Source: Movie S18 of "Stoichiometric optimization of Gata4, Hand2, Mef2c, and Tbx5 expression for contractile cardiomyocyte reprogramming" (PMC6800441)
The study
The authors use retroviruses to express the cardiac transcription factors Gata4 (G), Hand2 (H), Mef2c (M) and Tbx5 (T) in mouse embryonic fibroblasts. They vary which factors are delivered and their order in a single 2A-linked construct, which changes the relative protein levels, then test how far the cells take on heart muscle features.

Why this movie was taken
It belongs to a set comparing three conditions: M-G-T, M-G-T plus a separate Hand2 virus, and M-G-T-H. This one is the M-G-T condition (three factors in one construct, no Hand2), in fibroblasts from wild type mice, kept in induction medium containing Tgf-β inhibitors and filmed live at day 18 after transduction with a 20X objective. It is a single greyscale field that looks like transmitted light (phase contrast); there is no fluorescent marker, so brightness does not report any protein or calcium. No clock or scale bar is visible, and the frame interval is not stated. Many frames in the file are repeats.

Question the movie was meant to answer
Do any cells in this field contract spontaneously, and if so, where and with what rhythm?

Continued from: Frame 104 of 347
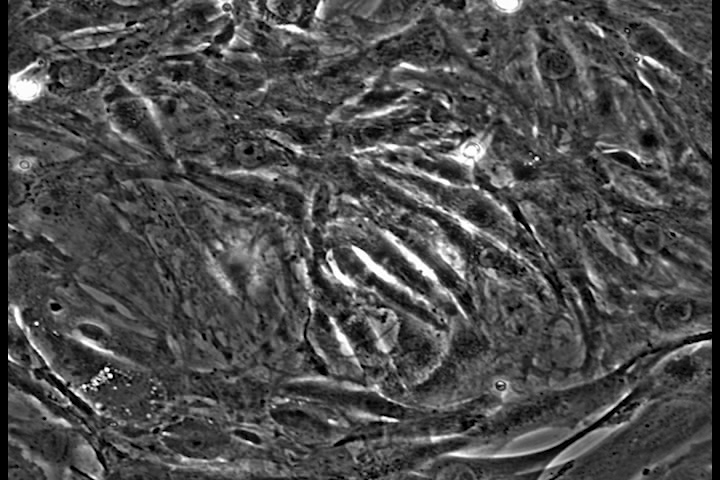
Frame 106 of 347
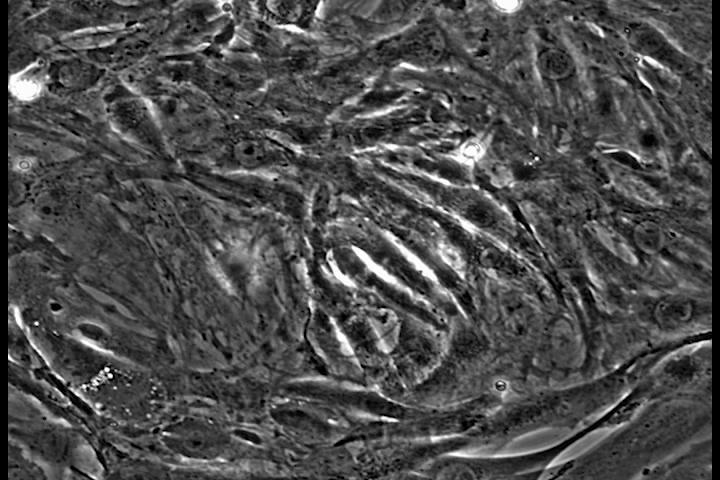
The granular cell completes its relaxation just as the large rounded cell reaches nearly full contraction. The rounded cell's cytoplasm slides toward its curved border and bunches there, which makes it look coarser. Material just inside the border moves the other way, so the cell is shortening and is not merely being pulled. The granular cell's bright patch is back in place, and the ridges are at their resting length.

The surrounding cells do not shift or blur, so a focus change is not needed to explain the rounded cell's texture.

This is the rounded cell's second contraction, about 85 file frames after its first. Both came shortly after the granular cell contracted, but one granular beat between them brought none. A pathway with two-to-one block between the cells would give that pattern. Two independent slow pacemakers would do so too, and with only two events neither reading can be preferred.

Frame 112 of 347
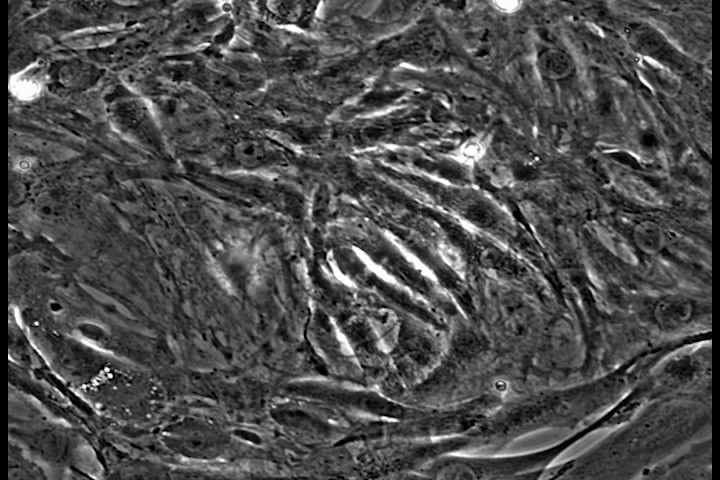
The large rounded cell reaches its peak and begins to relax, and the ridges contract once more. The rounded cell holds its bunched, coarse cytoplasm at first; by the end roughly a third of the displacement has been recovered. The outermost ridge, relaxed at the start, shortens again, its peak falling about 16 to 17 file frames after the previous one. The granular cell rests.

So the ridges keep their pace whether their neighbours are contracting or not. Neither the long contraction of the rounded cell below nor the strong pull of the granular cell above has visibly reset them. Under firm electrical coupling the faster cell would be expected to drive the slower ones, or all to settle on one rhythm. Here each appears to pace itself, which suggests that excitation and contraction have been assembled within single cells but that the cells are not joined into one tissue. The outlying fibroblasts are still motionless, in contrast to this active cluster.

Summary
Several neighbouring cells in this day 18 culture contract and relax spontaneously, so Mef2c, Gata4 and Tbx5 without added Hand2 have built at least some cells able to cycle between pull and release. The broad fibroblasts around them do not move. The granular cell between the thick ridges and the fan contracts three times, at frames 11-16, 50-56 and 97-104, its ends converging so that its middle shortens by about 4%. The outermost ridge contracts most often, with peaks near frames 13, 29, 45, 61, 79, 96 and 112. The large rounded cell contracts more slowly, at frames 20-29 and from 104 to beyond 112. A narrow cell under the second ridge pulls near 16 and 74, and the fan's nucleated cell weakly near 82-86. All recover almost completely, except the rounded cell's last contraction, which is still relaxing when the clip ends. This fits excitation, calcium release, myosin pull and calcium removal, but only the mechanical part is visible. The file holds one clip of about 115 frames that then repeats twice, so later frames add no new beats.

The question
Yes. Contraction is confined to one cluster of elongated, granular and rounded cells, and the cells do not share a rhythm. The ridges are regular, about 16 to 17 file frames per beat. The granular cell is irregular, with intervals of about 37 and 50 frames, and the rounded cell's two contractions are about 85 apart. Each distinct image lasts about three file frames, so peaks are known only to within a few frames. If the file plays at about 30 frames per second and was not sped up or slowed, the ridges would beat a little under twice per second; the recording rate is not given. Contraction of single cells is well supported by movement from both ends toward the middle. Sarcomeres, calcium and cardiac identity are not shown.

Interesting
First, cells that touch beat at different rates and phases; at frames 56-59 the granular cell relaxes as the ridge contracts. Other reprogrammed fibroblast cultures contain groups beating in unison (PMC3935923), so weak gap-junction coupling here is likely but unproven. Confidence is high for the separate rhythms, low for the cause. Voltage or calcium imaging of the cluster with connexin 43 staining would test it.

Second, the rounded cell contracted after the granular cell's first and third beats but not its second. This could be two-to-one conduction block or chance; confidence is low, with only two events. A longer recording, and pacing the granular cell while watching the rounded one, would decide.

Third, contraction kinetics differ: the granular cell pulls and releases within about 10 to 12 frames, whereas the rounded cell takes about 20. Slower calcium removal, different myosin isoforms or softer attachment could each explain it. Confidence is high for the difference, low for the mechanism. Calcium transients with traction force, then SERCA2 and α-actinin staining of the same cells, would separate these.

Flicker beside the broad cell near the upper edge is a jittering, out-of-focus particle over a motionless nucleus, so no second beating area is supported there.

